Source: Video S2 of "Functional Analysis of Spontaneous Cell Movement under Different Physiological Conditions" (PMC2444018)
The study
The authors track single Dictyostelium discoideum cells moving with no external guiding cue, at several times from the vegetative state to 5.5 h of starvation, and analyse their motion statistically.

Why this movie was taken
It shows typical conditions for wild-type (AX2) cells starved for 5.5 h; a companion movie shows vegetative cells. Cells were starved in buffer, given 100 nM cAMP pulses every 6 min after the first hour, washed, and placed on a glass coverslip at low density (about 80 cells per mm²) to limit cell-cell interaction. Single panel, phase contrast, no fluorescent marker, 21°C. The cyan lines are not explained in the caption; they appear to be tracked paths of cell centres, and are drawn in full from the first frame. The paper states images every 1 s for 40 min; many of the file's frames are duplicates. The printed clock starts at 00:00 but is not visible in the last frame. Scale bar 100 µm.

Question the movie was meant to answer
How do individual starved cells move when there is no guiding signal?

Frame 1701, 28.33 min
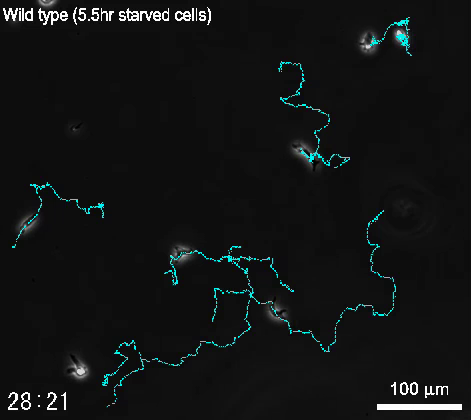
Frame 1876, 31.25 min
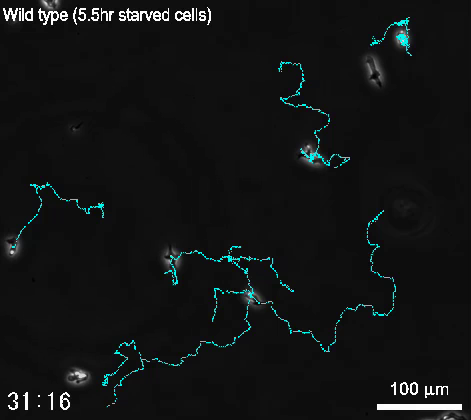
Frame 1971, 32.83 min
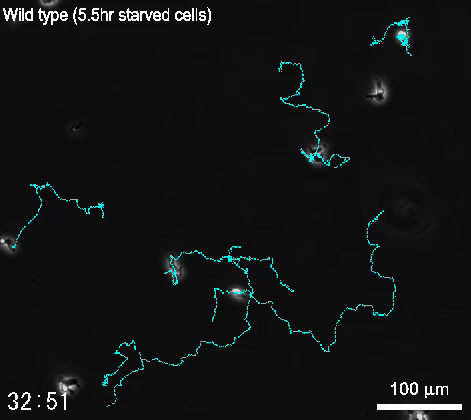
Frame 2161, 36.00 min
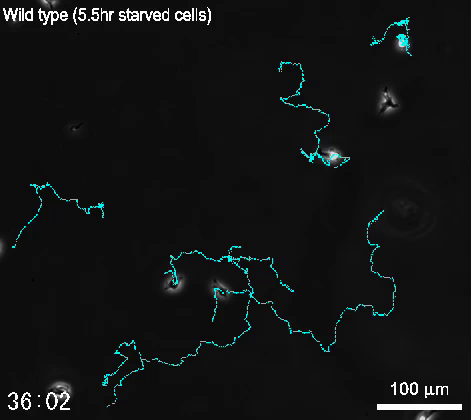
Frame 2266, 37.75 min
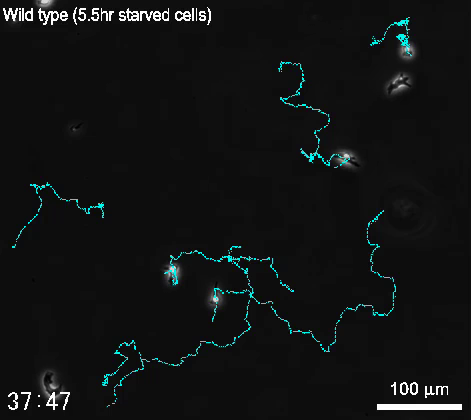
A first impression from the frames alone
A cell stalls and turns sharply where another cell had contracted about 26 min earlier. The right-hand cell slows, becomes many-armed, compacts and leaves at a sharp angle at the point where its path meets the central cell's track. At 4.57 min the central cell was compact and bright within a few µm of this point, and it had long left the field. No living neighbour is close, so the notes treat the turn as spontaneous. A deposit left on the glass could have biased it; starved Dictyostelium are known to leave membrane material behind and to release vesicles carrying cAMP-making activity. The glass itself could also have a patch that makes any cell contract. Chance is a serious alternative, because this cell also turned sharply near 22 min away from any drawn track.

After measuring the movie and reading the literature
Cell crosses an old track without stopping
One starved amoeba crosses a spot where another cell had contracted about 27 minutes earlier; it makes a brief local bend and then contracts as it leaves, but it does not stall, and it does similar things away from any drawn track.

The test that would settle a trail effect, many crossings with rinsed glass or cells unable to make cAMP, cannot be run here. What can be asked is whether this one event, 1 of 3 crossings in the movie, is unusual.

The first reader saw the right-hand cell slow, branch, compact and leave at a sharp angle where the central cell had contracted 26 min earlier. The place is right. Independent tracks follow the authors' cyan lines, and the right cell's centre passes 0.24 µm from the old path. It is near the junction in frames 1871-1946; the central cell was there, bright and compact, about 27 min earlier. The right cell puts out several arms.

The stall is not there: net speed over the named window is 12.3 µm/min against its own median of 9.6, and it crosses the spot in 75-90 s against a median of 115 s. The turn is brief. Over 30-60 s it is 50-57°, and the window's maxima are reached by only 4-9% of the cell's positions; but 44-48% of its windows of equal length contain a bend as large. Over two to three minutes it is 20-28°, which is ordinary. Compaction is partly right: the cell is ordinary while within 10 µm, then brightens from frame 1951 into its top 1.7% and peaks 22 µm past the junction. It is as bright at several places away from the crossing. The same measures find the visible turns of 113° and 103° and slow phases of 4-5 µm/min.

When the central cell's path is moved to random places, crossings as slow occur in 69% of cases and 2-min turns as large in 75%; other radii and trail ages agree. Pooled over the three crossings, speed is a little low (p = 0.08), but the right cell does not contribute, and turning shows nothing (p = 0.62). The vegetative movie gave no usable crossing.

The best explanation is spontaneous movement. Starved cells split pseudopods at about 55-60° (PMC2668753) and turn 42° on average at 5 h (PMC2920832). That this bend was a pseudopod split is inference. The source paper treats motion statistically and does not analyse crossings. Deposits left by Dictyostelium are reported elsewhere, but no deposit was visible here, and thin membrane would be missed. The trail interpretation is not supported, though a small effect is not excluded.

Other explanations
1. Deposited trail (membrane, or vesicles carrying ACA) biases the turn: about 4%. For: such material is reported (PMC5445419, PMC12887596); the local bend and later compaction; pooled speed over 3 crossings is lower than with shifted tracks (one-sided p = 0.08). Against: that trend comes from the other two cells (lowest single p 0.12), while the right cell is faster than usual on the track; pooled turning p = 0.62, brightness p = 0.11. No deposit is visible at the junction (mean grey level 11.66, 11.50, 11.50 before, between, after), but this imaging would miss thin membrane.
2. A patch of glass that makes any cell contract: about 3%. For: both cells became compact within about 20 µm of the place. Against: the right cell is not unusually bright within 10 µm of it and peaks 22 µm past; it compacts equally elsewhere.
3. A living neighbour or diffusible signal: about 1%. The central cell's track had ended; no other cell is in the 100-pixel (about 118 µm) square crop in frames 1701-2041. A signal from further away is untested.
4. Overlay artefact: rejected for the crossing, which is in independent centroids. That the junction of four drawn lines makes the turn look sharper is inference.

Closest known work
Nearest: PMC2668753 (opened, passages): starved Dictyostelium in buffer turn by split pseudopods at about 55-60° or by de novo ones in nearly random directions; the same kind of event, but old tracks are not studied. PMC2920832 (opened, passages): turn angle 42° at 5 h; same scale as the 32-39° here. PMC2444018 (opened): same movie; pooled statistics, no crossings. PMC12887596 (opened): Dictyostelium leave retraction fibres and migrasomes on glass, also in random migration; roles are only suggested. PMC5445419 (opened, passages): migrating cells leave ACA-containing vesicles needed for streams (citing Kriebel 2008, not opened); not sparse crossings. PMC8257581 (opened, passages): cultured cells respond to long-lived footprints; other cell types. What is left as new: nothing shown; only the untested idea of a response to another cell's trail at low density.

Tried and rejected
Event against own and all-cell windows: not slow, 2-3 min turn not large. Short arms and brightness: upper tail of own frames for bend and later brightening, but equal bends occur in 44-48% of own windows of that length. Shifted tracks and variation of radius and age: no effect for the right cell; a weak pooled slowing (p = 0.08) from two other cells. Those two were viewed: the middle cell lingers in frames 961-1281, the entering cell in 1576-1781; speeds at the 41st and 30th percentiles of their own tracks. Solidity as a branching measure: insensitive (0.94 against 0.95; 18th percentile), so branching rests on viewing. Grey level at the junction: no change, insensitive. Vegetative movie: no usable crossing. One script failed and was rerun.

